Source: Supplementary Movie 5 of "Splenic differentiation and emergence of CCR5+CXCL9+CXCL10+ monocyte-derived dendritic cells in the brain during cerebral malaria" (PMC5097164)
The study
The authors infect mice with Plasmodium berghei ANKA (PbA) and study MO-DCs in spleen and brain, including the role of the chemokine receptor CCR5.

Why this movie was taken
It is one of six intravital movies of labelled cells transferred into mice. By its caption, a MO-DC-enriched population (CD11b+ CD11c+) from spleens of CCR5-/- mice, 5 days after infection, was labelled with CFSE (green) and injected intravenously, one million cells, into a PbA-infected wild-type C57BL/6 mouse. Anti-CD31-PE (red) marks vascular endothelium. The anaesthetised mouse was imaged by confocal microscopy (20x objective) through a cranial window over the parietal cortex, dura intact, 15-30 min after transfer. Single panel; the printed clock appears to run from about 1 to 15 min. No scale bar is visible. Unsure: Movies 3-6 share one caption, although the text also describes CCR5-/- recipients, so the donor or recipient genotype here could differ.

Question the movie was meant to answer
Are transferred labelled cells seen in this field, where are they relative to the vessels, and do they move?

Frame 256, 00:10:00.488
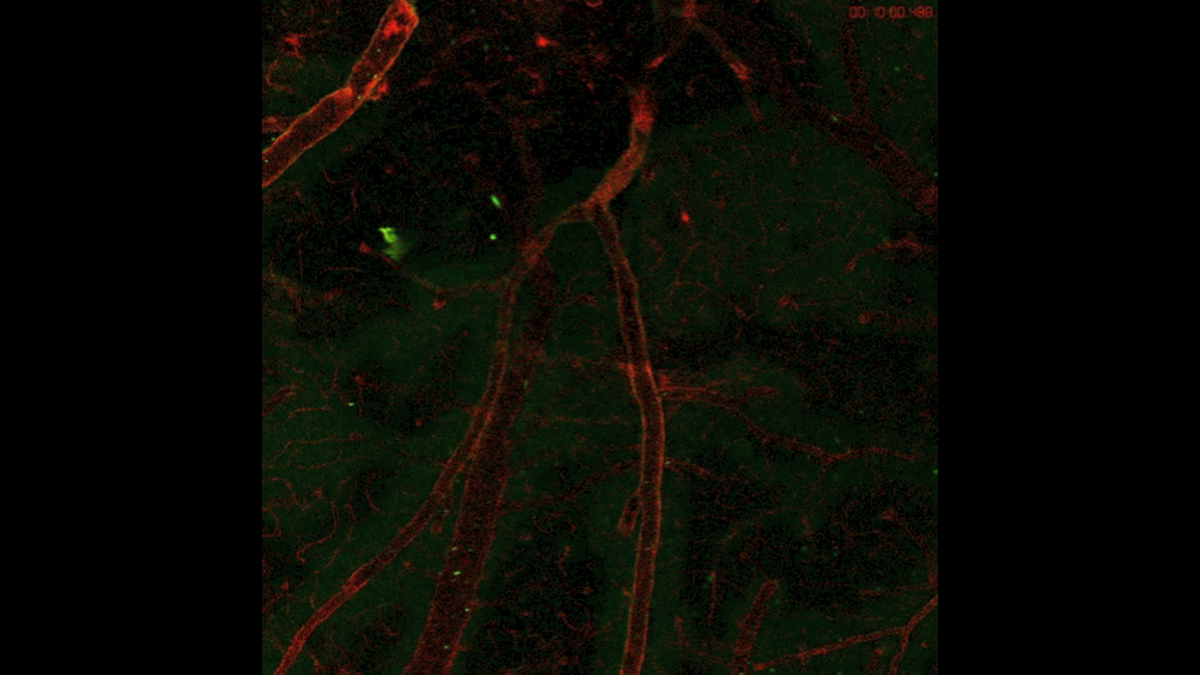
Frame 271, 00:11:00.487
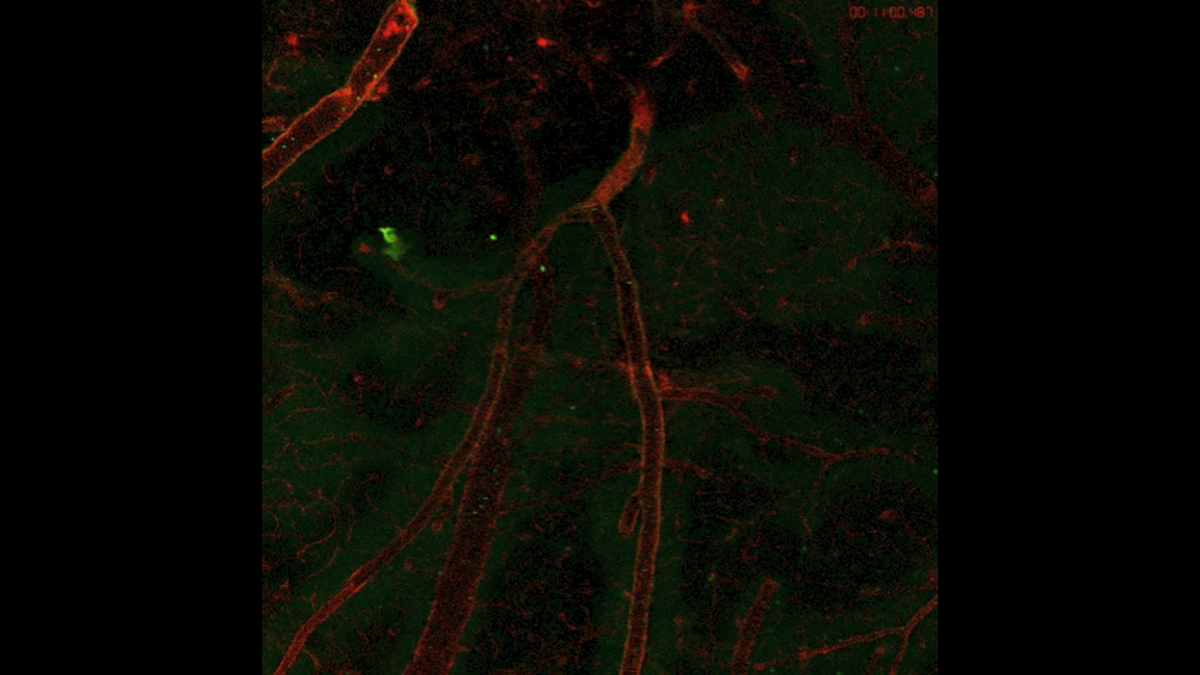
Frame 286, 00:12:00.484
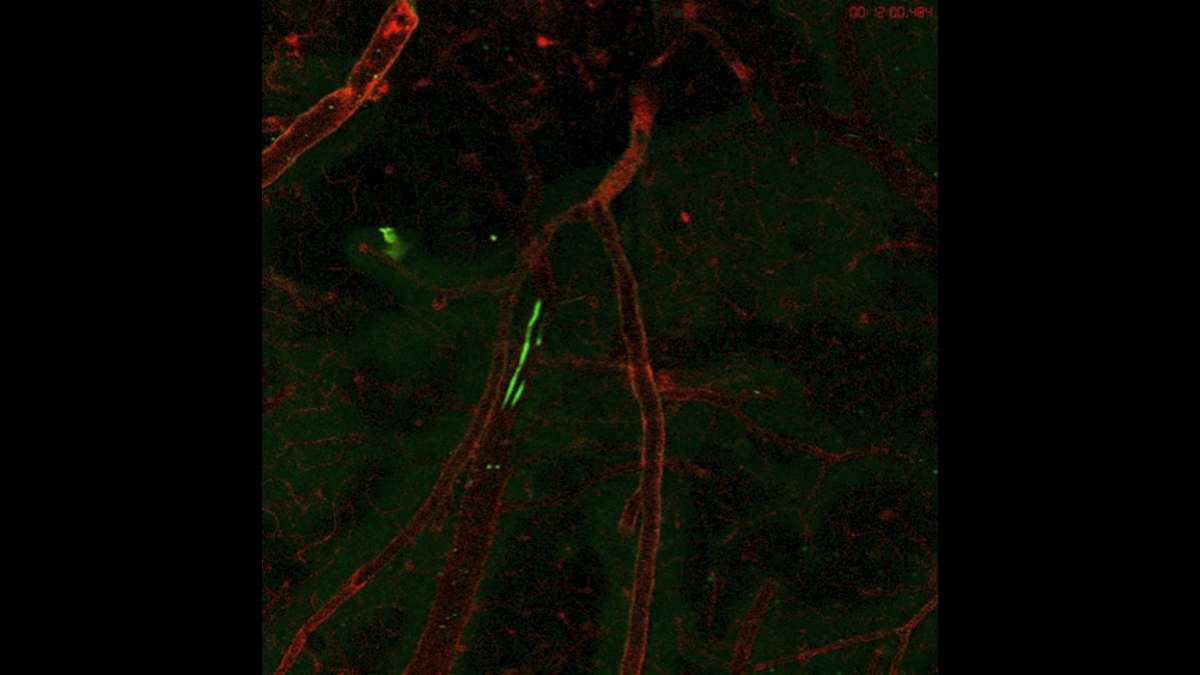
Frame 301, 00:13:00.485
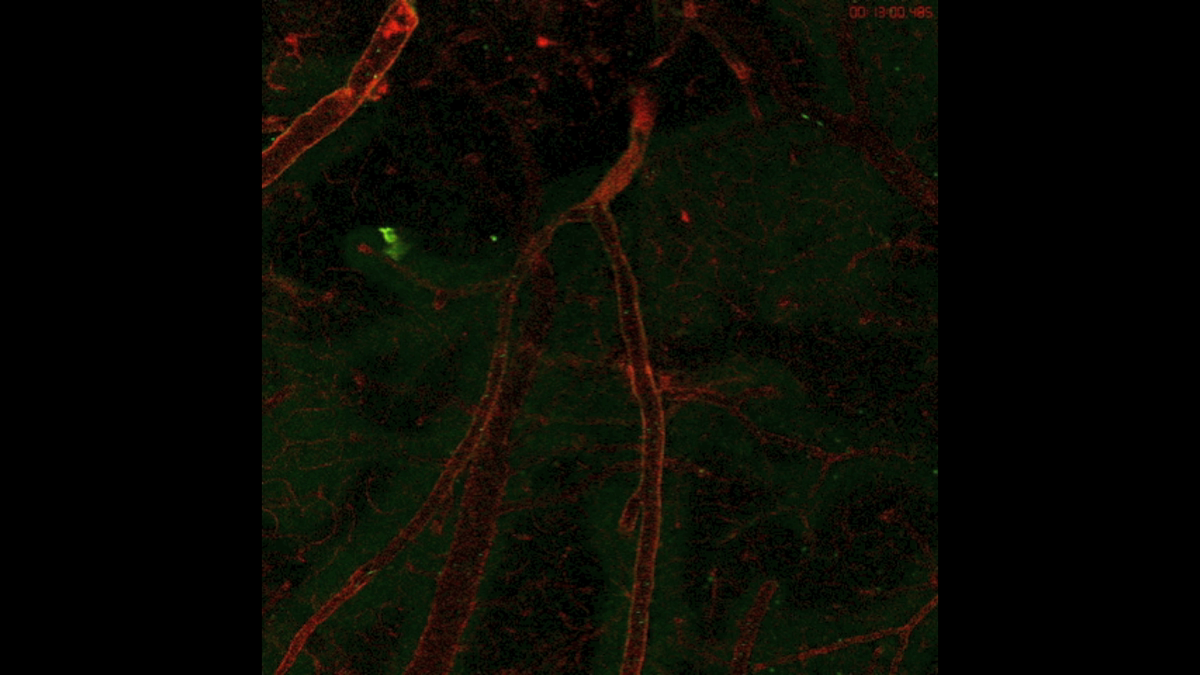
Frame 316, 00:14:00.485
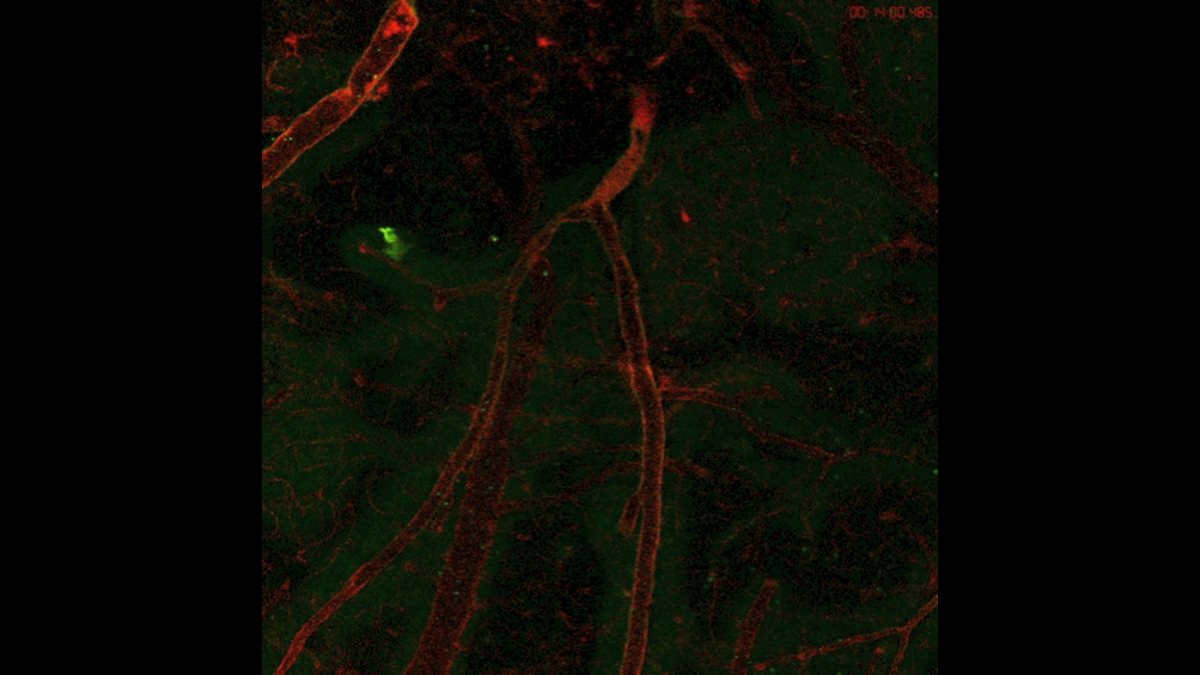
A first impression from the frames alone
Two bright parallel CFSE tracks share one end level, with a matching pair of spots farther along the vein. Seen: a long wavy track, a shorter parallel track and a small spot beside them appear in one scan. Nothing comparable is there a minute before or after. Both tracks end at nearly the same level, and two side-by-side spots lie farther along at a similar spacing. Inference: two or more cells moved together, roughly in step with the slow scan axis. A common change in flow, or a scan or averaging boundary, then ended both tracks. The pair of spots may be the same cells met again. If so, the scan acts as an accidental velocimeter and shows MO-DCs travelling as a group or loose aggregate rather than one by one. A long chain of cells, a fibrous strand or a projection of several planes would look similar.

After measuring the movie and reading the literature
Long green tracks: cells moving with the scanner
Two long parallel green tracks, seen in 1 of 15 images of a brain vein, are best read as a few bright labelled cells stretched because they flowed along with the microscope's scan line; whether they travelled as a group is not established.

What is missing comes first: the file gives no line rate, scan direction, averaging or z settings, and no flow tracer. The event occurs in 1 of 15 images and in 0 of 4 independent other movies. Its cause is therefore inferred.

The tracks themselves are real. In the image held over frames 286-300, a long track (y 299-407), a shorter one (y 381-406), a side spot and two spots on one row lie in the wide dark vein; images before and after show nothing like them. Both tracks fade over y 396-406, and the spots have nearly the same spacing, 8.2 against 8.5-9 px.

The length is probably not that of a cell. A point scanner draws line after line, so a cell moving with the advancing line is met repeatedly; published theory predicts this stretching (PMC6610068). At one venous Y in Movie 1, 12 of 36 objects in the downward limb are at least 10 px long, against 0 of 74 in the upward limb, and this holds at three thresholds. Two other veins judged to run downward agree. A wide vein in Movie 6 does not: 0 of 26. Faster flow could explain that, but was not measured. In Movie 5 the upper vein yields taller objects than the lower in the other scans (7 against 3 rows), weaker at the highest threshold.

The rest of the first reading is less secure. A row is a moment, so a common end suits a shared change in flow. But shared ends are 1 of 54 and 0 of 29 pairs in Movies 1 and 2. A planted control shows the test would usually have found three such pairs and often missed two. No tear appears in the image. Chance is nearly as likely as a flow change. That the two spots are the same cells met again rests on spacing alone.

Grouping rests on 5 bright vein objects in this scan against 3 in the other 14. If the spots are repeats the excess is modest (0.02 after choosing the best scan), and none of five distinct movies shows more pairing than chance. An aggregate, a bolus and chance all remain.

The source passages, Fig. 9d and the supplementary captions report counts and reduced arrival of CCR5-/- cells, not this event. Movies 4 and 5 are one recording. What is left as new is a single possible group passage. The rest is a known scanning effect acting on what are probably flowing cells.

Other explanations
1) Loose group: about 40% that the cells passed together in time, about 15% for a physical aggregate. For: 5 bright vein objects in this scan against 3 in the other 14; Poisson 3e-6 if all five are distinct, 0.0014 (0.02 after picking the best of 15 scans) if the spots are repeats. Against: same-scan pairs within 25 px are not in excess in any of 5 distinct movies (p 0.39, 0.28, 0.10, 0.45, 0.14), and the event was chosen after being seen. 2) Chance coincidence of the two ends: about 40%. Shared ends: 1 of 54 pairs in Movie 1 (p 0.47), 0 of 29 in Movie 2. With planted pairs the test caught 3 planted in 100% and 90% of trials, but 2 planted in only 58% and 68%, so frequent field-wide synchrony is unlikely there; rare synchrony is not excluded. Within one vessel only 3 pairs could be tested in Movies 1 and 2, 0 shared. 3) A fixed place where flow changes (about 15%, may add to time). For: the upper vein favours tall objects. Against: in scans 2 and 4, objects 18 and 12 rows tall lie at y 418 and 421, beyond 407; only 0-2 tall objects cross y 407, depending on threshold, so this test is weak. 4) Tissue jump, stitching or averaging boundary: about 5%; no tear found, but a z-projection boundary is untestable. 5) Fixed fibre or adherent chain: about 5%; seen in 1 scan only. A free-floating strand carried by flow remains possible (about 5%). 6) Ghost image: about 3%; starts and brightness profiles differ, and Movies 1-3 show no horizontal peak at 8-9 px. The main movie has a peak at 10 px, which this event alone would produce.

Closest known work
Nearest: PMC6610068 (opened, passages). Same: a blood cell scanned along its flow looks longer, tending to infinity as its speed nears the scan speed, and shorter when scanned against the flow. Differs: line scans of red-cell shadows along the fast axis; here labelled leukocytes on the slow axis of a 2D image. PMC4102563 (opened, passages): rolling and adherent monocytes in brain vessels in experimental cerebral malaria; no scan-matched tracks in the passages read. PMC9022085 and PMC4465795 (not opened, listed): scanned blood-cell speed. PMC5097164: source paper. Left as new: only the possible group passage and the common end, each seen once.

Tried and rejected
Shared end rows in Movies 1 and 2: no excess; planted control shows the test finds 3 planted pairs but often misses 2. Same-vessel shared ends: 0 of 3 pairs in Movies 1 and 2, too few. Same-scan clustering: none of 5 movies above chance; no planted control run for this test. Heartbeat or breathing period in row shifts: no period agreed between movies, no planted control. Horizontal ghost: not supported. Fixed stitching row: not seen. Movie 6 wide vein as a further example of long objects: failed, 0 of 26. Speed from track slope: dropped, sideways drift and resampling confound it. Movie 4 as a repeat: identical file. Literature search for circulating dendritic-cell clusters: nothing relevant listed.

